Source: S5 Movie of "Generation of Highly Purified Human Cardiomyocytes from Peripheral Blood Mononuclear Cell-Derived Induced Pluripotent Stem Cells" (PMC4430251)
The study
The authors reprogram T cells from the blood of a human donor into induced pluripotent stem (iPS) cells, direct these towards heart muscle cells (cardiomyocytes) as floating aggregates using activin A, BMP-4 and bFGF, and compare ways of separating cardiomyocytes from other cell types. One way is metabolic selection: culture in glucose-free medium containing lactate.

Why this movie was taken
It documents a culture after metabolic selection for nine days. In the protocol, some batches were selected in suspension, plated on gelatin-coated dishes and given a second lactate treatment as an attached layer; the text cites this movie for that step. The split of the nine days between suspension and plate, and the day of differentiation, are not stated. The cells are living, with no fluorescent marker; the image is a single greyscale transmitted-light view. There are 241 frames; the frame interval is not stated and no clock is printed. Scale bar 100 µm.

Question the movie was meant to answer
What do the cells left on the dish after selection look like, and do any of them move, where and with what timing?

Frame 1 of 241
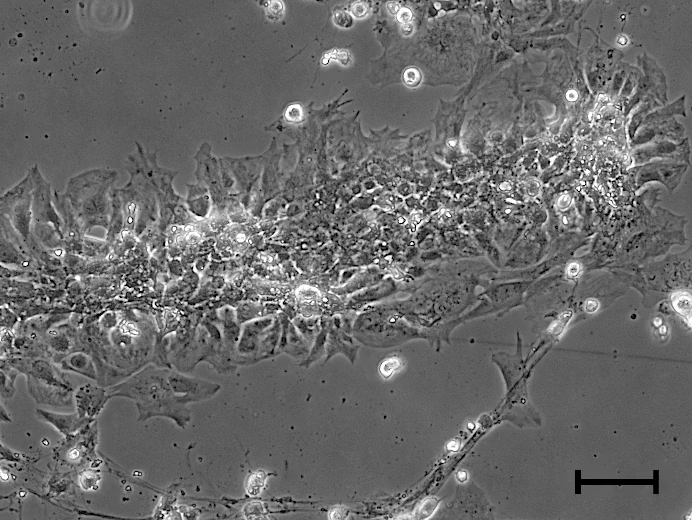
The cells on this dish are probably mostly cardiomyocytes made from T-cell-derived iPS cells, survivors of nine days in which lactate replaced glucose. Cardiomyocytes can convert lactate to pyruvate and oxidise it in their mitochondria, whereas undifferentiated and many non-cardiac cells rely on glucose and tend to die. In a working cardiomyocyte, an action potential admits calcium, the sarcoplasmic reticulum releases more, and myofilaments shorten; gap junctions carry the excitation to neighbours, so a connected sheet can beat as one. The movie tests whether these survivors contract, and whether separate regions share a rhythm.

The survivors have attached as a crowded, probably multilayered band roughly 300 µm across with its margins, its granular core packed with small cells. Along its margins cells spread thinly onto bare dish, and their edges bow inward between pointed anchorages, as expected of cells pulling against fixed adhesions. A slender cord of cells runs from the band to a sparser strand below, a possible mechanical or electrical bridge. Rounded, refractile cells and fragments are probably dying or detached, fitting the selection, and the open dish around them fits heavy cell loss or sparse plating. Shape alone cannot prove cardiac identity, since fibroblast-like cells also spread this way, and a single frame cannot show beating.

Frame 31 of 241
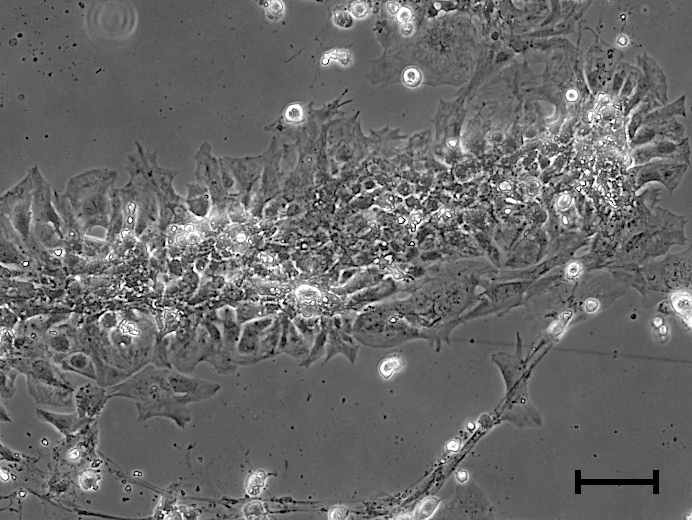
The attached cells are at mechanical rest throughout this interval. The packed core, the spread marginal cells and the cord to the lower strand keep their shapes and positions in every frame, with no inward pull that later relaxes. The pointed anchorages and bowed edges also hold, so the steady tension they suggest is not visibly changing, and no cell spreads, crawls or detaches.

This does not argue against cardiac identity. Cardiomyocytes that beat slowly spend most of each cycle relaxed, with calcium returned to the sarcoplasmic reticulum or pumped out of the cell and the myofilaments disengaged, so these 30 frame steps could be a pause between beats. Some cells may instead be quiescent or non-contractile. Without a known frame interval, the length of this rest cannot be turned into a beating rate.

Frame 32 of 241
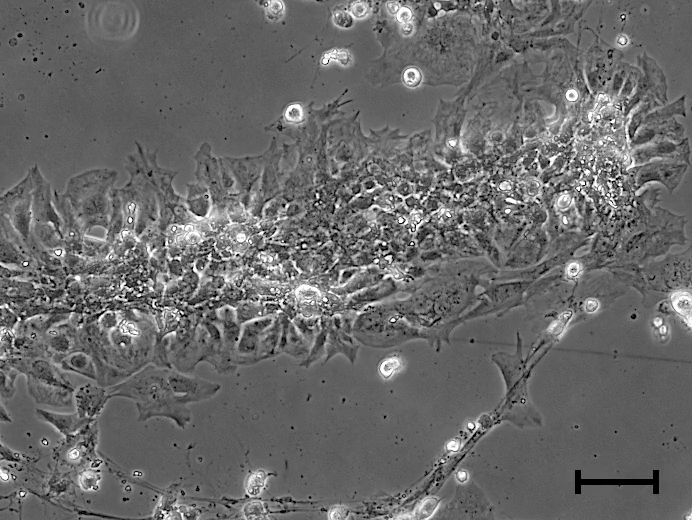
The attached cells remain at mechanical rest across these two consecutive frames. The granular core, the spread cells along the lower margin and their pointed anchorages keep their positions, and the cord to the lower strand is neither pulled taut nor slackened.

Because these frames are neighbours, the stillness suggests that no contraction is under way at this moment. A cell in mid-twitch should shorten or relax from one frame to the next and tug on the cells joined to it. If these are cardiomyocytes, they are probably in diastole, with cytosolic calcium low and few myosin heads bound to actin, or else they are quiescent. The bowed edges persist, so the tension they imply is probably held by the resting cytoskeleton and its adhesions rather than by a beat. One frame step cannot separate a pause from a lack of beating.

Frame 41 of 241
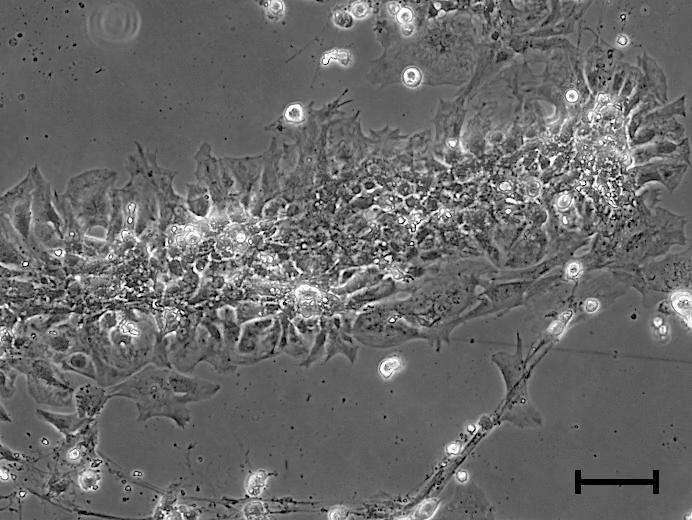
The cells in the band contract as a tissue and almost fully relax within this interval, the first direct sign that the survivors are working muscle. From frame 33 core cells along the whole band shorten together. Beside the dense knot at the band's far end a rounded cell is drawn about 5 µm toward the knot, and in the bright cluster some 500 µm away cells shift 2–4 µm. The pull is greatest near frames 36–37 and mostly gone by frame 41. The pointed anchorages hold while the inner ends of the marginal cells are tugged.

An action potential has probably raised calcium, engaged cross-bridges and spread through gap junctions, since regions across the band start within about a frame of one another. The lower part of the cord and the strand below stay still at that moment and then contract on their own at frame 38, moving 2–6 µm, and are still contracted at frame 41. Both tissues are therefore probably cardiomyocytes, but the strand either follows the band after a long delay or has its own pacemaker.

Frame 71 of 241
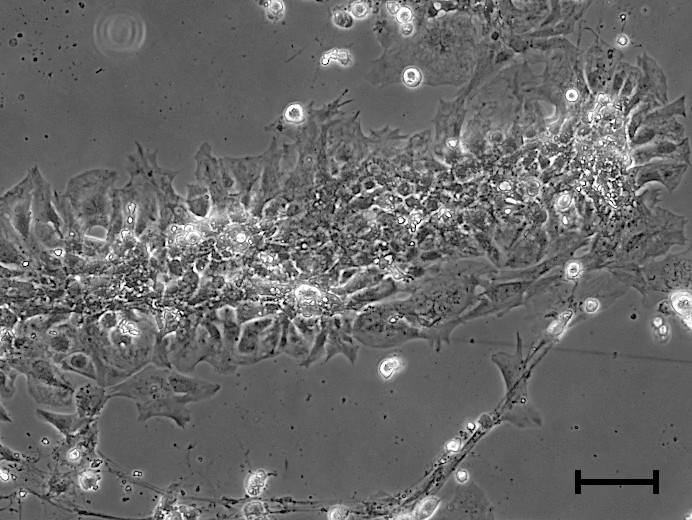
The lower strand and cord finish relaxing early in this interval, and after that the whole culture rests. The strand is near full contraction at frame 41 and recoils by about frame 45–46, while the band loses the last fraction of a micrometre of its own twitch over the same frames. From then to frame 71 neither tissue moves again. The bowed edges and pointed anchorages of the marginal cells are unchanged, so nothing points to retraction, crawling or detachment.

If these are cardiomyocytes, SERCA and sodium-calcium exchange have probably lowered cytosolic calcium, cross-bridges have detached, and stretched cytoskeleton and fixed adhesions have restored the resting shape. The strand's contraction lasted about six frames at half height, close to the band's six to seven, so both look like the same kind of muscle on different schedules. The rest that follows is already several times longer than either twitch, which points to slow spontaneous pacing, with pacemaker cells drifting toward threshold.

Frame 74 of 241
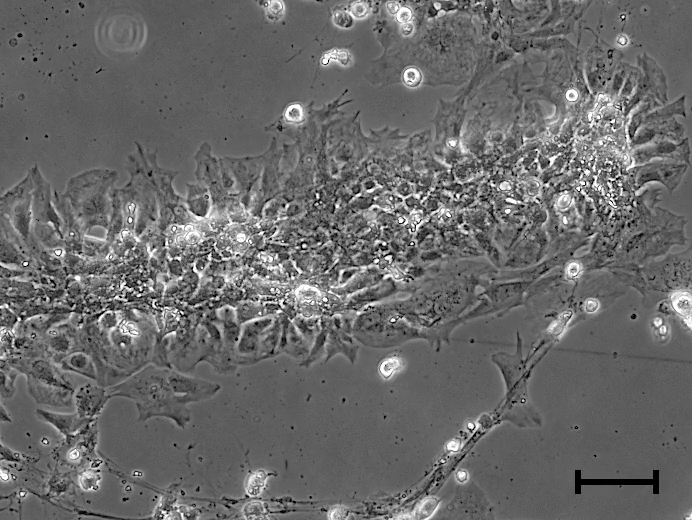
The attached cells remain in diastole across these four consecutive frames. The star-shaped cell straddling the cord keeps both of its spread ends and its thin upper process in place. The cord stays straight, and the flattened cells on the band's lower margin hold their pointed anchorages. No movement is seen in the core or in the lower strand either.

The band has now gone 41 frames since its twitch began and the strand 36, with only the first several frames of each spent contracting. If these cells are cardiomyocytes, calcium is probably low, few cross-bridges are formed, and pacemaker cells are depolarising slowly toward the next action potential. The resting shape is held by cytoskeleton and adhesions rather than by beating. One twitch in each tissue does not yet show whether either keeps a rhythm.

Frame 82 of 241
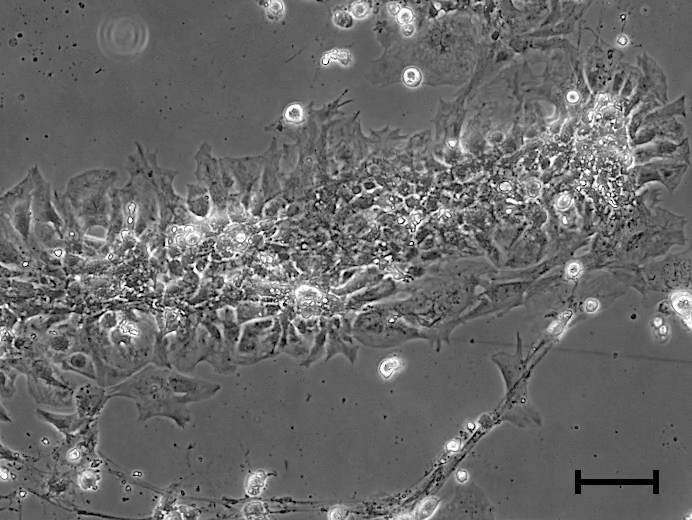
The cells of the band contract again, 42 frames after their previous onset. The movement starts at frame 75 and involves the whole core: the rounded cell beside the dense knot is drawn about 5.5 µm toward the knot, and cells of the bright cluster several hundred micrometres away shift 2–4 µm. The pull is greatest near frames 77–79, and by frame 82 the rounded cell has about 2 µm still to recover. The outer anchorages hold while the inner parts of the marginal cells are tugged.

A repeat with the same size, place and shape is what a spontaneous heartbeat-like cycle predicts: an action potential raises calcium, myosin shortens sarcomeres, and fixed margins resist and then restore length. Regions across the band start within about a frame of one another, which fits gap-junction spread. This time the cord and lower strand stay still, without the contraction that began five frames after the band's last onset. The strand is thus not simply following the band after a fixed delay, and probably has its own pacemaker.

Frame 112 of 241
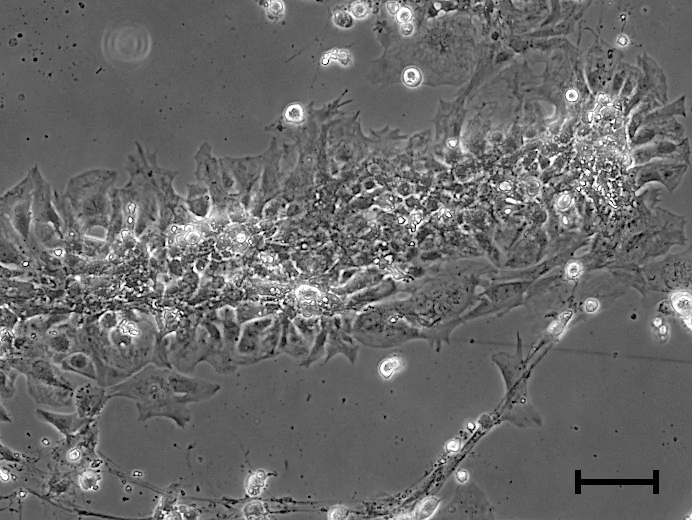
The lower strand and the lower part of the cord contract by themselves, while the band rests. The band completes its recoil by about frame 85, the rounded cell beside the dense knot returning the last 2 µm. At frame 91 the strand begins to shorten, moves about 4 µm by frame 93 and relaxes by about frame 98. The core shows no movement at that time, and toward the star-shaped cell the pull along the cord fades to about a micrometre.

The strand's onset comes 53 frames after its last one and 16 after the band's, instead of 5 as before. Two tissues with shifting relative timing and different intervals are best explained by separate pacemakers without effective electrical coupling. The cord is therefore part contractile tissue and part passive link: its upper portion seems to pass on neither excitation nor much force. If these are cardiomyocytes, the upper link may be made of non-cardiac cells, or have too few gap junctions to bring the neighbouring muscle to threshold. Neither possibility is visible here.

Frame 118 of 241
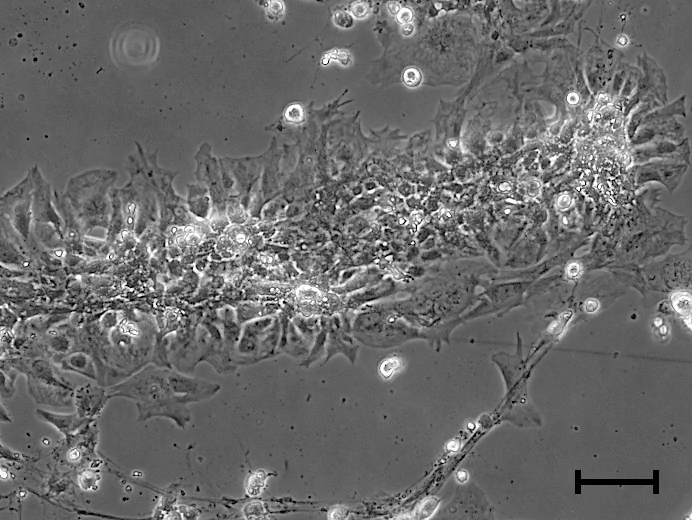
The band contracts again, with a sharp onset. From frame 112 to 117 it stays at rest; then, within a single frame step, the rounded cell beside the dense knot is drawn about 4 µm toward it. Core cells along the whole band shift in the same step, including the bright cluster several hundred micrometres away, and so do small groups of cells beyond it. The marginal anchorages, cord and lower strand hold still.

This onset comes 43 frames after the last, which followed the one before it by 42, so the band has a slow and regular rhythm. A pacemaker cell has probably just reached threshold, and the action potential has opened L-type calcium channels, triggered sarcoplasmic calcium release and engaged the myofilaments. Movement across some 800 µm within about a frame fits gap-junction spread; passive pulling alone is less likely to reach so far past cells anchored to the dish, though the frames are too coarse to show a wavefront. The strand's silence again separates it from the band.

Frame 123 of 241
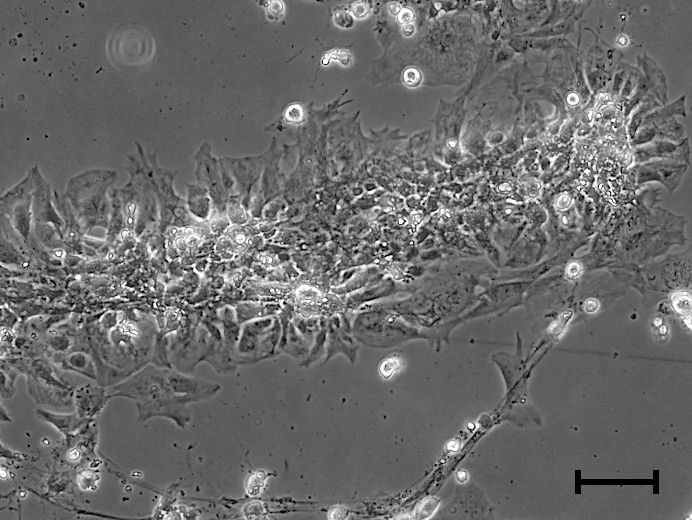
The core cells pass through the peak of their contraction and begin to relax. The rounded cell beside the dense knot is drawn in further, to about 5.6 µm by frames 120–121, and has come back by roughly 1 µm at frame 123. The bright cluster farther along the band also reaches its greatest displacement near frame 121 and by frame 123 has given back only about a fifth of it. Marginal anchorages, cord and lower strand stay in place.

If these are cardiomyocytes, the rise ends when sarcoplasmic release stops, and SERCA then returns calcium to the store while sodium-calcium exchange exports the rest. Cross-bridges detach, and stretched cytoskeleton and neighbouring cells begin to restore the resting shape. Most of the shortening took one or two frames, whereas the return has barely started three frames after the peak began. Fast shortening with slower relaxation is typical of cardiac muscle and argues against lasting retraction.

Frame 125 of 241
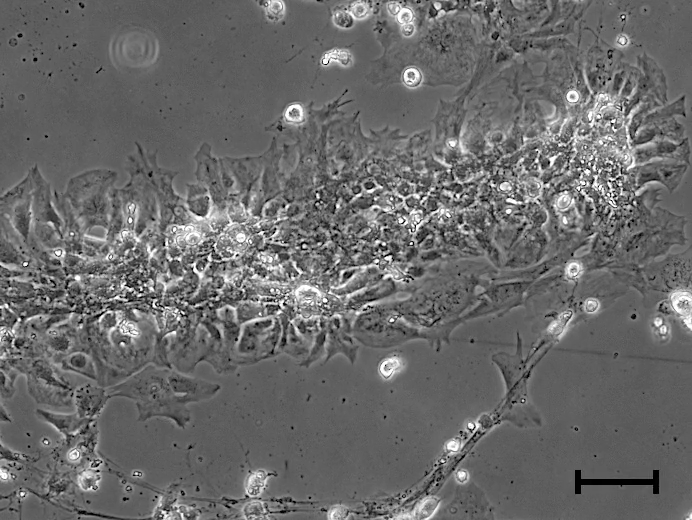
The core cells are now in the fast part of relaxation. The rounded cell beside the dense knot moves back about 3 µm over these two frame steps, roughly 1 µm and then 2 µm, leaving nearly 2 µm of the pull still to recover. The bright cluster farther along the band recoils over the same frames and is slightly ahead, with most of its displacement gone by frame 125. The marginal anchorages, cord and lower strand hold.

If these are cardiomyocytes, calcium has probably fallen far enough for most cross-bridges to detach, letting stretched cytoskeleton and neighbours restore resting length. The return gathers pace smoothly, as expected when calcium removal comes first and elastic recoil follows. The movement is the reverse of the onset, in the same places, so it is relaxation rather than a new contraction. Recoil across the whole band within about a frame again fits a tissue activated together.

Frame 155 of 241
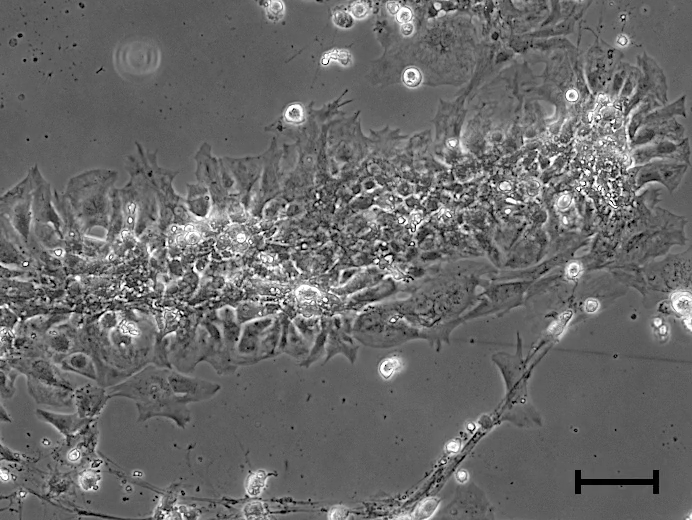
The lower strand and lower cord contract again while the band is in diastole. The band finishes its recoil by about frame 128 and stays still. At frame 148 the strand starts to shorten, reaches about 4 µm at frames 150–151 and is mostly relaxed at frame 155. The core cells, including the rounded cell beside the dense knot and the bright cluster, do not move with it. The marginal anchorages hold.

The strand's onset follows its previous one by 57 frames, after an earlier interval of 53, so it beats slowly and with slightly uneven pacing, typical of spontaneous activity. It falls 30 frames after the band's onset, compared with 5 and 16 before. This steady slip of timing shows that each tissue runs at its own rate. If both are cardiomyocytes, each has its own pacemaker cells drifting to threshold, and the upper cord fails to link them electrically. At the band's 42–43-frame interval its next onset is due near frames 160–161.

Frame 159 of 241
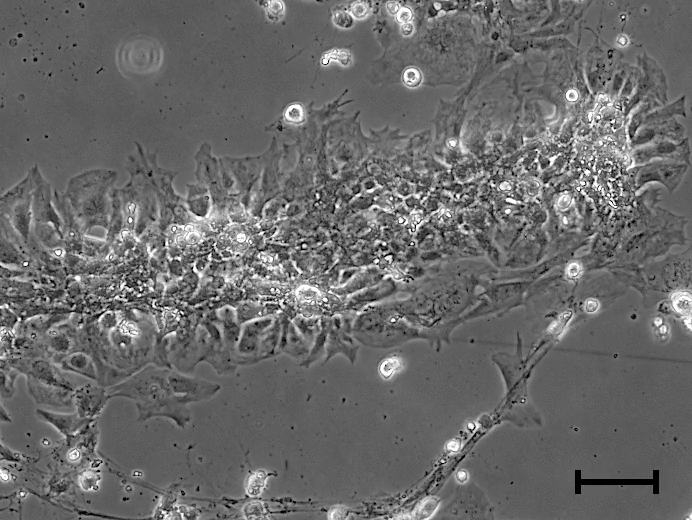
The band's cells remain at rest from frame 155 to 159, with no frame skipped, while the lower strand completes its relaxation. The strand recovers its last micrometre by about frame 157. The rounded cell beside the dense knot is not drawn inward, and the bright cluster farther along the band keeps its outlines. The spread marginal cells also hold still. An out-of-focus object keeps shifting, so the stillness is not simply a stalled movie.

If these are cardiomyocytes, the band is still in diastole: calcium is low, few cross-bridges are engaged, and no action potential has yet triggered a twitch. At its pace of 42–43 frames the next beat is due near frames 160–161, so rest up to now fits a steady rhythm. The strand's contraction a few frames earlier did not bring that beat forward, which again suggests that its excitation does not reach the band's pacemaker.

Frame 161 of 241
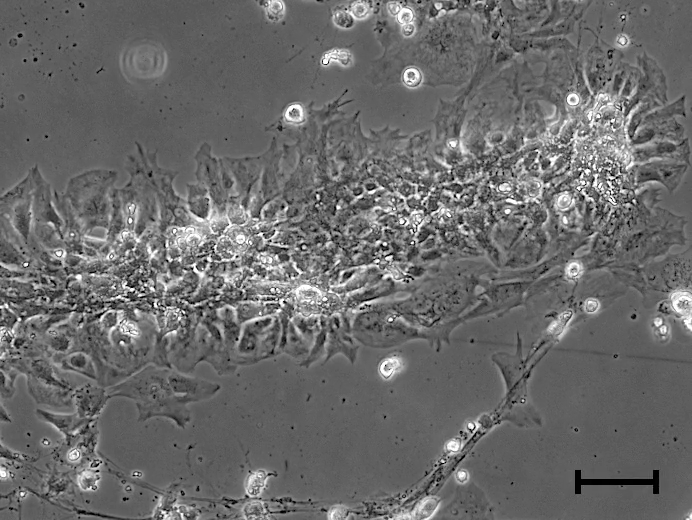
The band contracts again, on time for its regular pace. The rounded cell beside the dense knot is drawn about 4 µm toward it at frame 160 and 5 µm by frame 161. Core cells along the whole band move in the same steps, with the bright cluster several hundred micrometres away shifting 2 µm or more and changing outline. Marginal anchorages, cord and lower strand stay put, so this is not whole-field drift.

If these are cardiomyocytes, an action potential has probably triggered calcium release and cross-bridge cycling, shortening the core against fixed margins. Movement throughout the band within about a frame fits gap-junction coupling, although passive pulling could add to it. This onset follows the previous one by 42 frames, after intervals of 42 and 43, so the band's pacing is steady to about one frame. The strand, which began its own contraction 12 frames earlier, does not respond, and the band's timing was not changed by it.

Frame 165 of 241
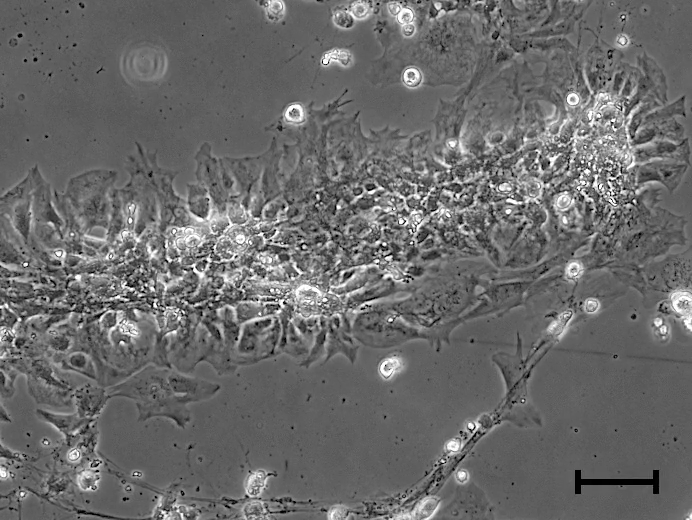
The core cells reach the peak of this twitch and start to relax, with most of the shortening still present at frame 165. The rounded cell beside the dense knot is held at about 5.7 µm near frames 162–163 and has come back by only about half a micrometre at frame 165. The bright cluster along the band is also most displaced at frame 163 and has recovered about a fifth. The marginal anchorages, cord and lower strand hold, so this is a local contraction rather than drift.

If these are cardiomyocytes, the myofilaments are still partly activated while SERCA and sodium-calcium exchange lower calcium, so cross-bridges are only beginning to detach. At the same stage of the frame 118 twitch both regions stood at nearly the same displacement. That repeat favours a stereotyped contraction cycle over lasting retraction, as expected when one action potential triggers one calcium transient of fixed duration.

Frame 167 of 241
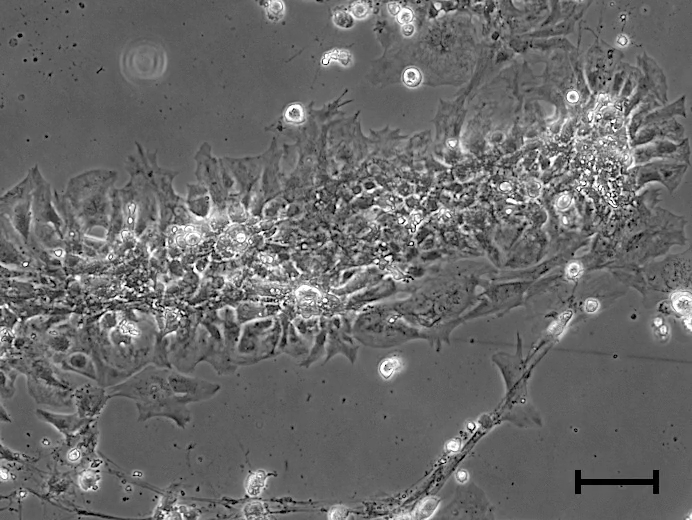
The core cells make the fast part of their return to resting length here. The rounded cell beside the dense knot moves back about 1 µm and then nearly 2 µm, leaving about 2 µm of the pull to recover at frame 167. The bright cluster recoils over the same frames and is slightly ahead, with most of its displacement gone, while the spread margins, cord and lower strand hold.

If these are cardiomyocytes, SERCA and sodium-calcium exchange have probably lowered calcium enough for most cross-bridges to detach, so stretched cytoskeleton and fixed neighbours restore diastolic shape. The frame 118 twitch was at the same point seven frames after its onset, as this one is, which favours a stereotyped cycle, brief against the 42-frame interval. The cluster is activated for about one frame less than the cells beside the knot, and that difference also repeated. It could reflect a shorter calcium transient there or a stiffer attachment.

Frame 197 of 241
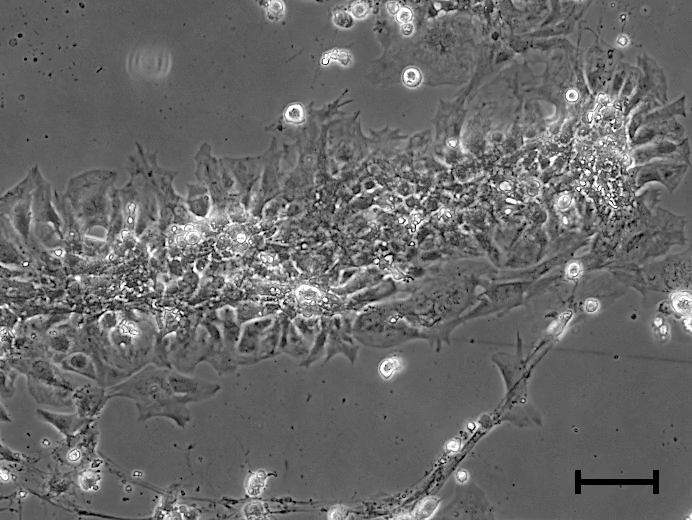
Both contracting tissues are in diastole for nearly all of this interval. The band finishes its recoil in the first few frames, the rounded cell beside the dense knot returning its last 2 µm, and then holds its resting shape. The bright cluster keeps its outlines, and the cord and lower strand do not move at all. The marginal anchorages are also unchanged, so the cycle leaves no lasting retraction.

If these are cardiomyocytes, calcium is low while pacemaker cells in each tissue drift slowly toward threshold. The band has beaten at intervals of 42, 43 and 42 frames, so its next onset is due near frames 202–203. The strand has waited 53 and 57 frames between its beats, which would place its next onset near frames 201–205. The two are therefore likely to fall close together this time, as two independent rhythms of different rate must do now and then.

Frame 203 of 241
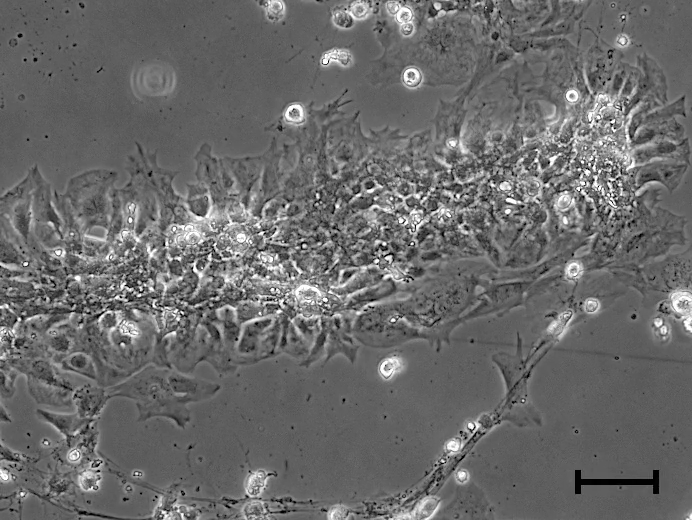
The band is at the end of diastole, and frame 203 shows the first trace of its next contraction. Through frame 202 the rounded cell beside the dense knot, the bright cluster and the rest of the core hold their resting positions. In the last step the rounded cell begins to be drawn toward the knot by about half a micrometre, and core cells along the band shift by about a tenth of a micrometre, above their resting flicker. The marginal anchorages, cord and lower strand hold. An out-of-focus object shifts throughout, so the stillness before it is not a stalled recording.

If these are cardiomyocytes, the pacemaker cells have probably just reached threshold and the first cross-bridges are forming. The onset comes about 43 frames after the last, as the steady pace predicted. Excitation precedes shortening by tens of milliseconds in cardiac muscle generally, so the action potential has probably already spread. The strand is also due but has not yet clearly moved.

